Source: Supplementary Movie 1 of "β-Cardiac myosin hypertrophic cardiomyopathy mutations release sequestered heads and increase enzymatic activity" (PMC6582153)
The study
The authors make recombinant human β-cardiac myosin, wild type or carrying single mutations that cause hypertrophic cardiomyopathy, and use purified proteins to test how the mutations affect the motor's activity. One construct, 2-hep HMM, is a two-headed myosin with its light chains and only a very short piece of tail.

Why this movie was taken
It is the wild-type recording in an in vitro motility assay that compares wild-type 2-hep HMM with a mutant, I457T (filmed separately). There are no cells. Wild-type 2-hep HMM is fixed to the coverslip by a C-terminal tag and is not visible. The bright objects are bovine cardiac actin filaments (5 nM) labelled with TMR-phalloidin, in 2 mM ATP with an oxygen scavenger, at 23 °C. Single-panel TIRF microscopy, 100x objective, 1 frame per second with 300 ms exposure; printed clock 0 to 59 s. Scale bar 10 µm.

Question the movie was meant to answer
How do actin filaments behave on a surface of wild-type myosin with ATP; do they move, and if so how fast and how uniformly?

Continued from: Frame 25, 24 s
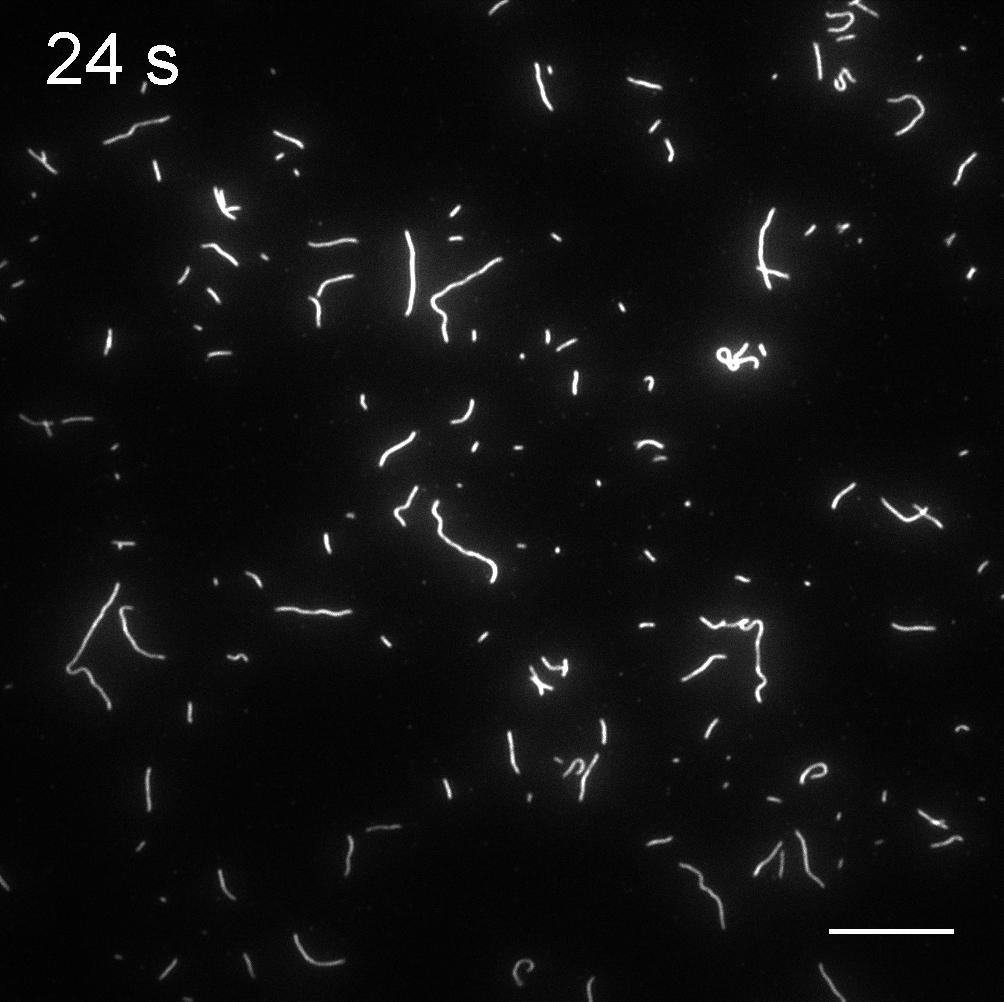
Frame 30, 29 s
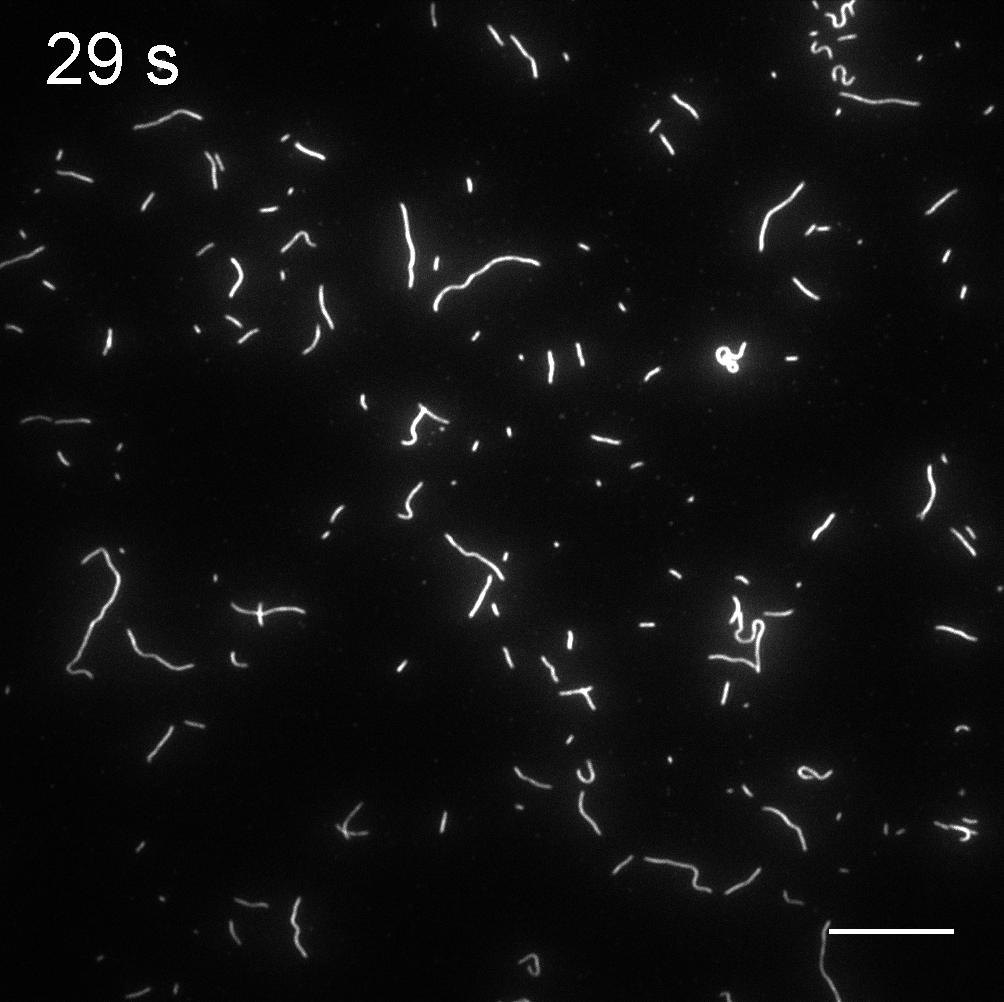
Wild-type heads are still driving free filaments at about 0.6–0.7 µm/s: a straight 6 µm filament moves 3.6 µm in 5 s, and a long hooked one draws its rear through a fixed bend at a similar pace. The slowed, straight filament of about 7 µm also recovers, advancing about 2.2 µm and mostly late in the interval, so its drag was probably a yielding contact.

The end-to-end pair now argues against annealing. Their joint opens at a sharp bend, leaving pieces of about 6 and 3.5 µm, close to the original partners, and the rear filament's tip runs past the other's tail. They were probably just sharing a track, though breakage at the bend would look similar.

The figure of eight stays anchored with one arm free, while a roughly 1 µm filament glides away from beside it. That filament is not a fragment of the loop. It sat still nearby for about the first 13 s, then came free and glided up to the figure of eight, so tethering of the shortest filaments can end. Several others remain tethered.

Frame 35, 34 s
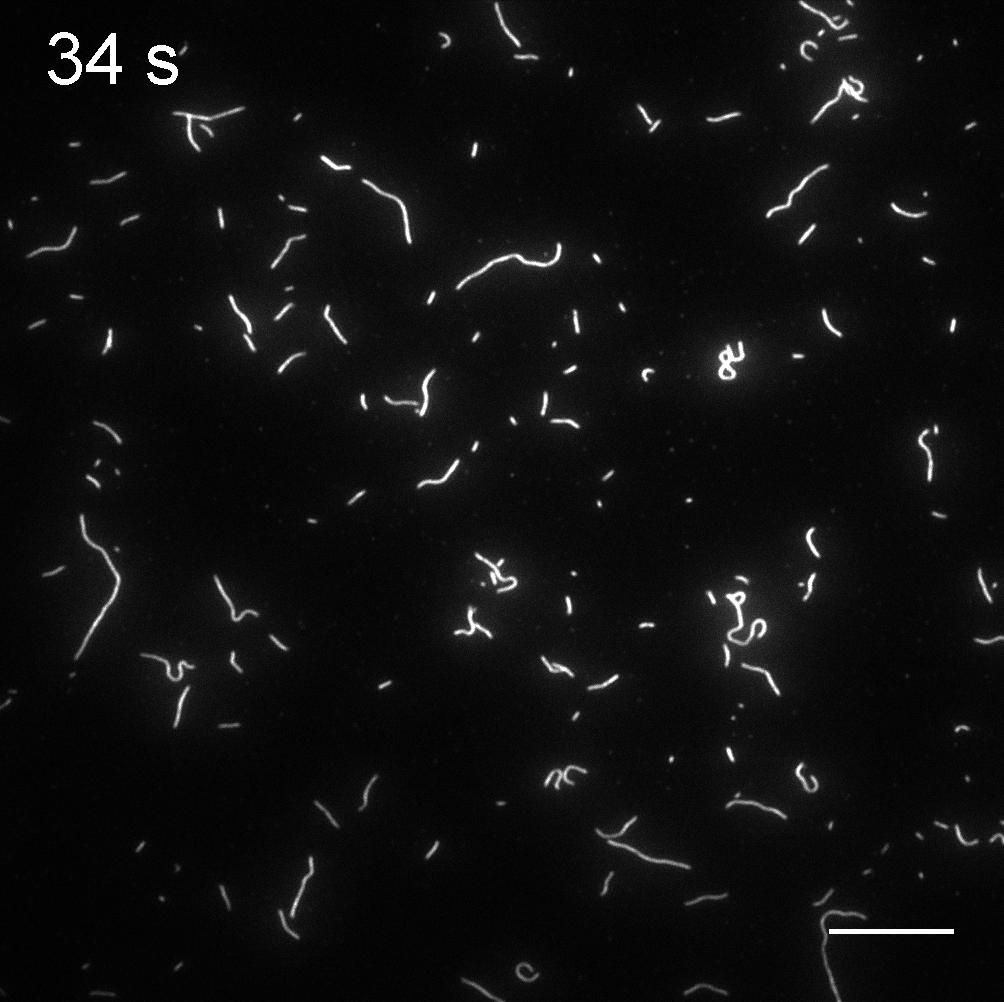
Wild-type heads still drive free filaments at about 0.6–0.7 µm/s: a nearly 7 µm filament advances 3.5 µm in 5 s, and a roughly 6 µm one moves similarly while pulling its hooked tail straight. Speed shows no sign of fading at 34 s, so ATP supply and motor activity appear sustained.

Front holds keep recurring at new places. The 6 µm filament left by the end-to-end pair folds into a squiggle at its front while its rear advances almost 3 µm, and another lower-left filament throws its stalled front into a loop. Since both had been gliding, the holds probably come from scattered inactive heads or contacts rather than defective filaments.

A sharply cornered outline below the folded 9 µm filament is a meeting, not a break. A 4.5 µm filament that had glided up to the folded one moves clear, briefly touches a 2 µm filament, and leaves it at its original length, while the folded filament keeps crumpling. The figure of eight loosens and its free arm hooks, but it stays anchored, as do several short filaments.

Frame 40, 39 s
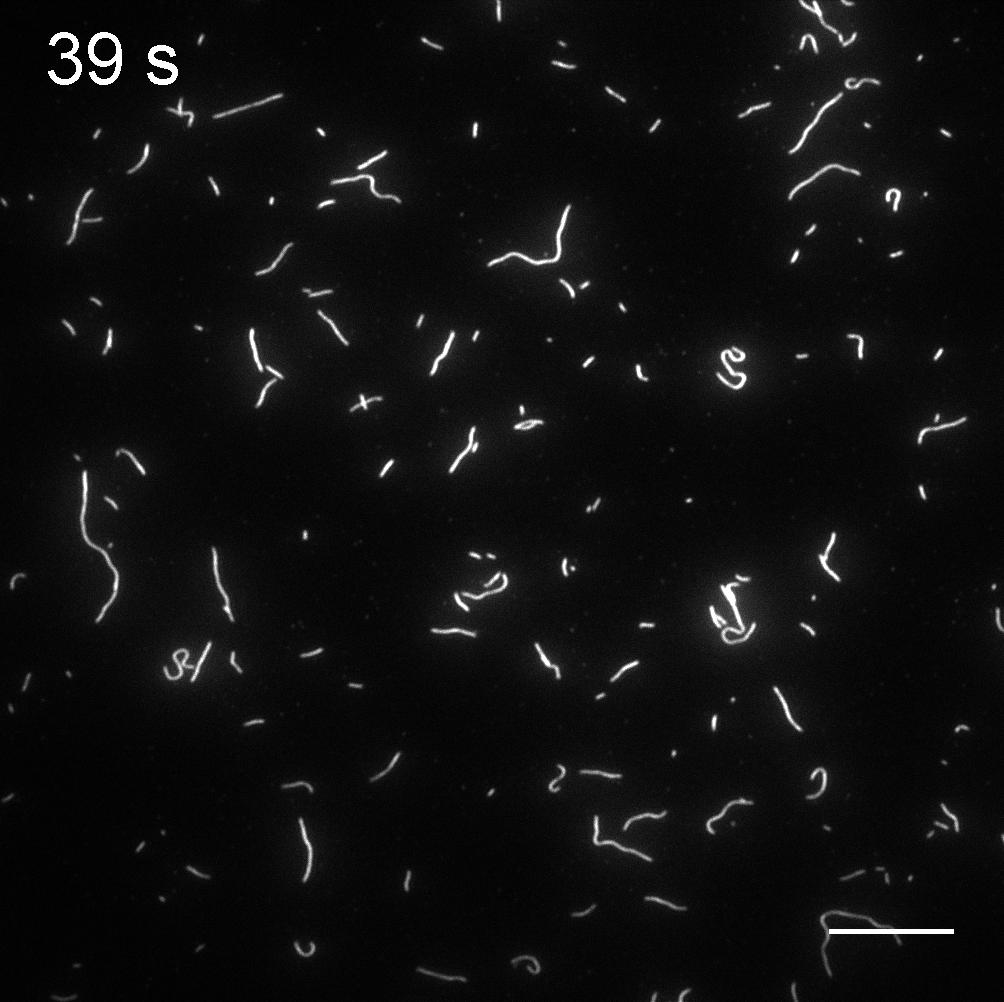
Wild-type heads keep long filaments moving at a steady 0.6–0.7 µm/s: the long wavy filament in the central field advances about 3.1 µm at both ends in 5 s, and the longest one on the left, about 13 µm, moves 3.3–3.6 µm through the same fixed bends. Matching front and rear advance means heads along each filament work at one pace, without net buckling or stretching.

Front holds still recur. The looped lower-left filament winds into a compact coil as its rear is driven in, while a nearby filament glides past it unimpeded, so the hold acts on that filament rather than blocking the area. A gently curved 3 µm filament also curls into a hook. The figure of eight uncrosses into an S without leaving its site, so it is still held; relaxation of stored bending or continued pushing by heads could both rearrange it.

Near the upper right, a tangle resolves into a straight 6–7 µm filament gliding away from a curled piece of about 3 µm. These two had been separate before the longer one ran into the curl, so they crossed and parted; neither was severed. One small stationary hook opens only at the end, so some lasting holds can probably yield.

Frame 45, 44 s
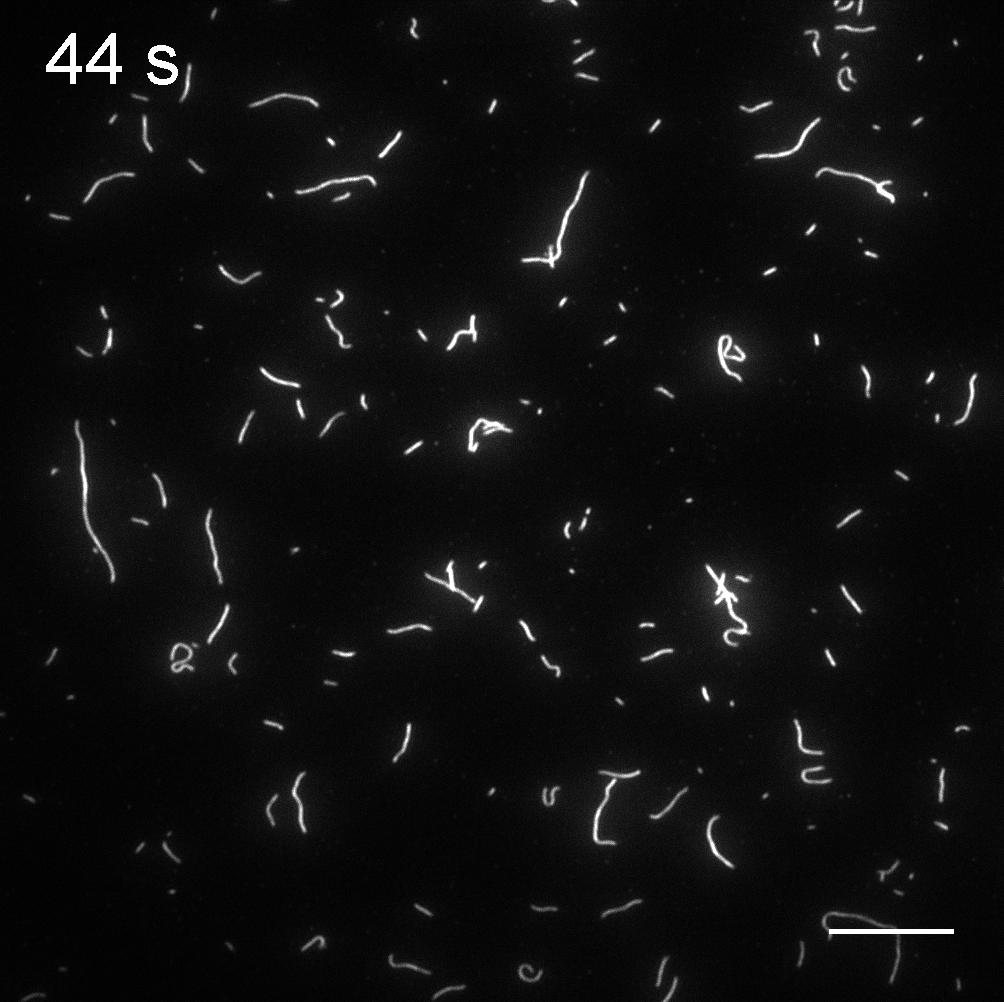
Wild-type heads still push free actin at about 0.6–0.75 µm/s: the bent upper-central filament advances about 3 µm at both ends in 5 s through a corner that stays fixed, and the longest one on the left advances 3.6–4 µm while its rear straightens.

Polarity now helps separate parting from breakage. A V-shaped outline at the right splits into two pieces of about 2 µm that glide away from the vertex in opposite directions. Fragments of one filament would share polarity and move the same way along its path, so these were almost certainly two touching filaments.

The S-shaped filament is being driven as well as bent: its lower hook is drawn in and straightens while the upper part winds into a loop, so heads still push it against a persistent front hold. Elsewhere, a gliding 4 µm filament turns into a pair of short ones and tangles with them, probably slowed at its front. Several short filaments remain tethered.

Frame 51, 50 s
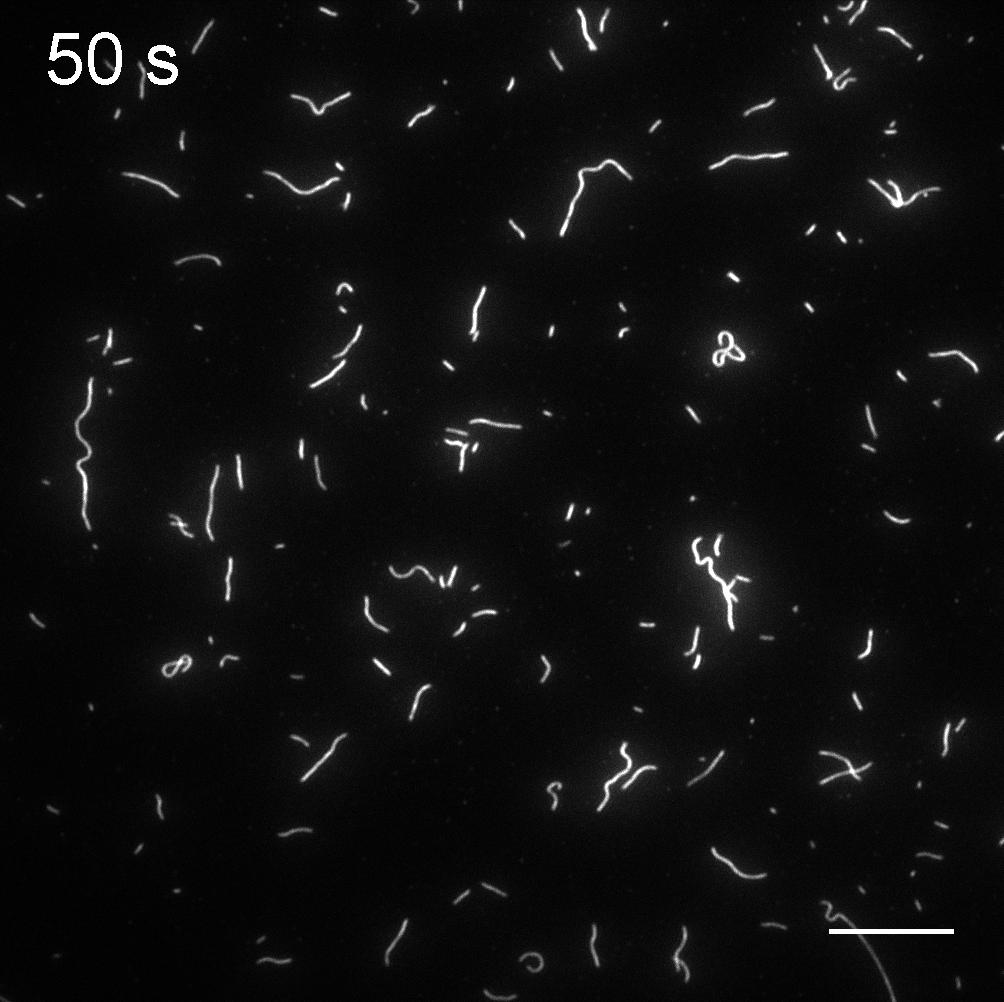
Wild-type heads still drive free actin at about 0.6–0.75 µm/s: two filaments on the left, of about 6 and 3 µm, each advance about 3.6 µm at both ends in 6 s, and the bent upper-central one feeds about 4 µm around a new turn. The longest filament becomes wavy because its rear advances about 4.6 µm and its front somewhat less, so mild front drag now reaches it too.

A 3 µm filament curls into a U and leaves on nearly the opposite heading. The surface therefore imposes no direction: actin polarity does, and the tethered heads probably swivel to follow it.

The S-shaped filament draws in its remaining tail and coils into three loops, confirming a persistent front hold. The central tangle opens into a gliding 4 µm filament and several short pieces; one had glided in from outside, so severing need not explain them all. A wavy filament also glides away from the two short ones, showing that contact was temporary. Several tiny filaments stay tethered.

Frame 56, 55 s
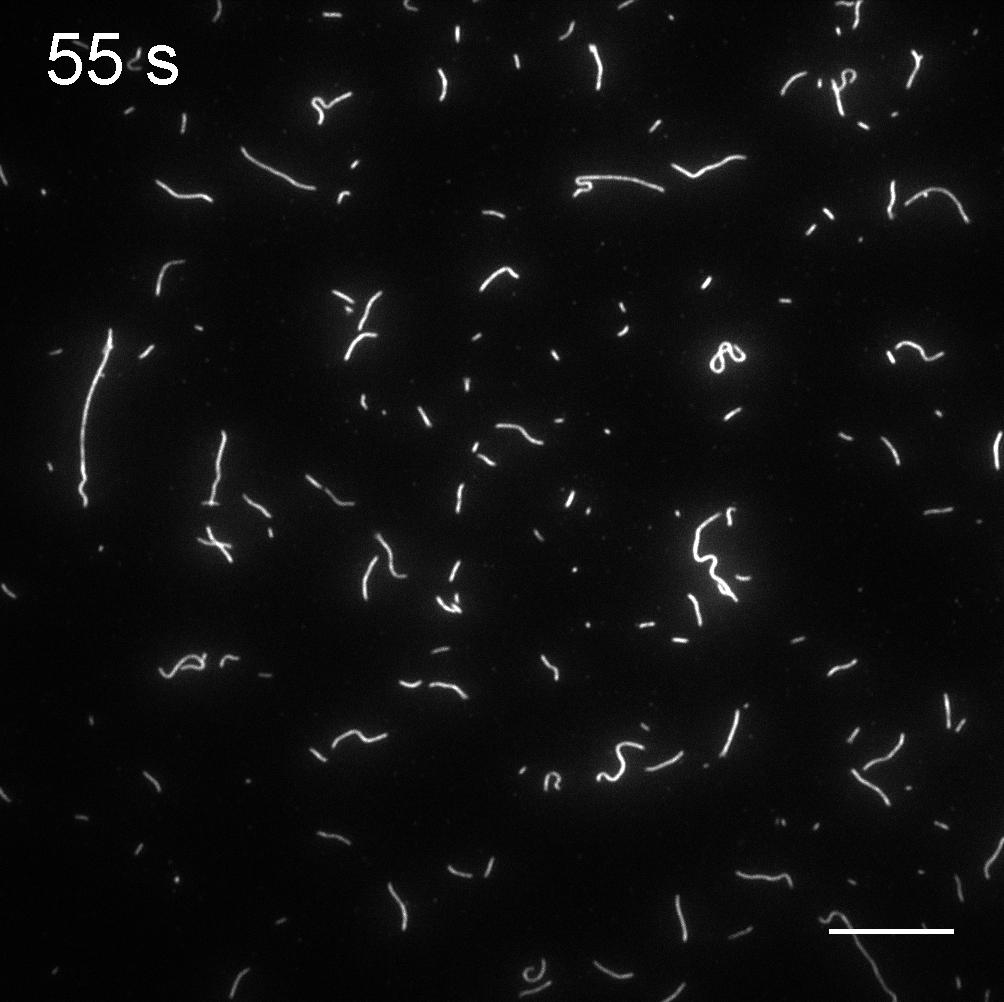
Wild-type heads show little sign of tiring at 55 s: a roughly 6 µm upper-right filament advances 3.1–3.5 µm at both ends in 5 s (0.6–0.7 µm/s), while others manage about 0.5 µm/s, probably because local drag varies.

The longest filament now shows drag shifting to its rear. Its tail advances only about 2 µm, mostly in the first 2 s, while the body's waves pull straight, so heads ahead take up the slack. Its front overlaps a tethered short filament, hiding the exact tip advance. The bent upper-central filament does the opposite: its rear outpaces its front and packs into a zigzag at the old corner, suggesting resistance there.

Two filaments of about 3 µm briefly align end to end on one heading, then the follower turns off, consistent with track sharing without annealing. A crossed pair also separates freely. The compact lower-left coil opens partly, but most of it stays at the same site, so opening alone does not show release; the three-loop filament and several tiny ones stay held.

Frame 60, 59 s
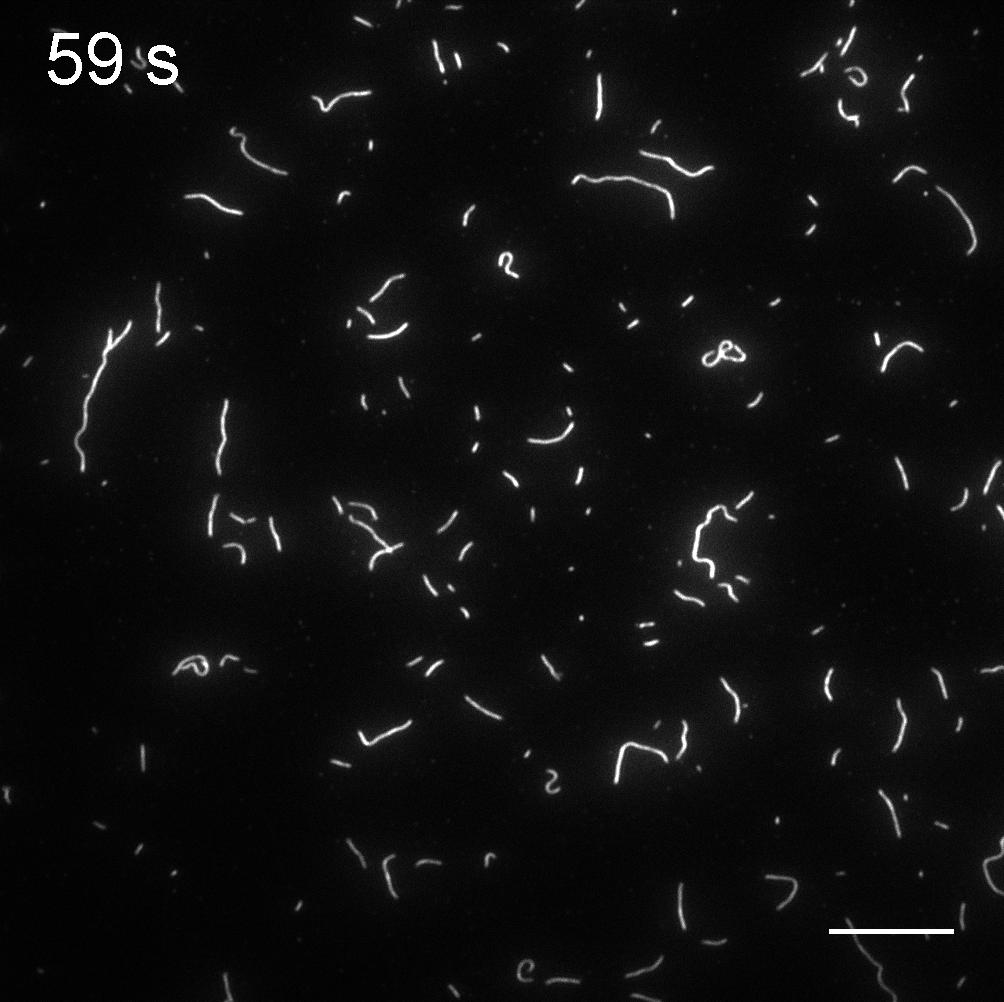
Wild-type heads are still working at full pace as the recording ends: the roughly 6 µm upper-right filament advances about 2.7 µm at both ends in 4 s (nearly 0.7 µm/s), and a similar one on the left about 2.4 µm.

Drag again proves local and often temporary. The longest filament's tail resumes about 0.7 µm/s, while its front bends away past the tethered short filament and its body ripples, so resistance has probably shifted forward. The bent upper-central filament pulls out its zigzag as its front advances 2.4 µm. A new front hold does the reverse: a 3–4 µm arch collapses into a hairpin as heads drive its rear toward a nearly fixed tip. The lower-left coil draws its tail back in without leaving its site, so its hold probably persists.

Over the minute, wild-type myosin sustains gliding of about 0.6 µm/s, with no fading and no preferred heading. Length matters only for the shortest actin: filaments of about 1.5 µm or more glide alike, but moving ones below 1 µm average only 0.3–0.4 µm/s, probably because too few heads reach them to keep one always engaged. The other exceptions, slowed, buckled or tethered filaments, probably reflect local contacts or inactive heads rather than a slower motor cycle.

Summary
Human β-cardiac myosin heads, fixed to the glass and unseen, take ATP-driven strokes that push phalloidin-stabilised actin along its own axis, presumably pointed end first. By 3 s most traceable filaments were gliding in many directions. Filaments of about 1.5 µm or more kept a median near 0.6 µm/s through 59 s, with bodies threading through bends that stayed fixed, as expected if many heads hold the track. Two filaments that met tip to tip overlapped by 13 s and slid apart by 16 s, showing opposite polarity. Where a front was held, heads behind kept driving and actin buckled. The roughly 8 µm filament caught at 9 s was a figure of eight by 20 s, an S at 39 s and loops again by 50–59 s. Many other buckles reopened as filaments resumed gliding, so that bending was elastic. About a dozen tiny filaments and a small hook near the lower edge stayed at their sites throughout, while one that sat still for about 13 s came free. Inactive heads or nonspecific contacts probably cause these holds.

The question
Yes, actin moves on wild-type myosin. Tracking all separable filaments, those of about 1.5 µm or more glide at a median of about 0.6 µm/s (middle half 0.5–0.7), unchanged across the minute. Paired frames at 0–3, 24–29, 39–44 and 55–59 s show this best. Speed does not depend on heading, nor on length above about 1.5 µm, but moving filaments below 1 µm manage only 0.3–0.4 µm/s. Uniformity is therefore good among longer free filaments and incomplete overall, since others are dragged, buckled or tethered. The movie cannot show whether held filaments reflect inactive heads or surface contacts. In the matching I457T recording, the same tracking gives about 1.4 µm/s, more than twice as fast, from one movie of each.

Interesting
First, front-held actin winds into loops for up to 50 s without escaping. Strongly bound, inactive heads could be the anchors. I am confident of the hold, unsure of the cause. In other work, blocking inactive heads with unlabelled actin raised the motile fraction (PMC6494787), so that treatment, or varying surface blocking, should change hold frequency if they are responsible.

Second, the shortest moving filaments are slower. Sliding speed is known to rise with the number of heads until it saturates (PMC8560993), so filaments below about 1.5 µm may meet too few. Confidence is good in the slowing, moderate in the cause; varying myosin density should shift the length at which speed levels off. The antiparallel pair fits heads being plentiful for longer actin: sliding past each other took about 6.5 s for 8 µm, twice the single-filament speed.

Third, a 3 µm filament bent sharply and lost a piece of just under 1 µm (20–24 s). Length and total fluorescence were conserved and the intact filament was evenly bright, so severing by bending strain is likely. Confidence is moderate, from one event, because several other apparent breaks proved to be touching or overlapping filaments. Faster imaging of two-colour actin, with filament counts and lengths with and without ATP, would test it.

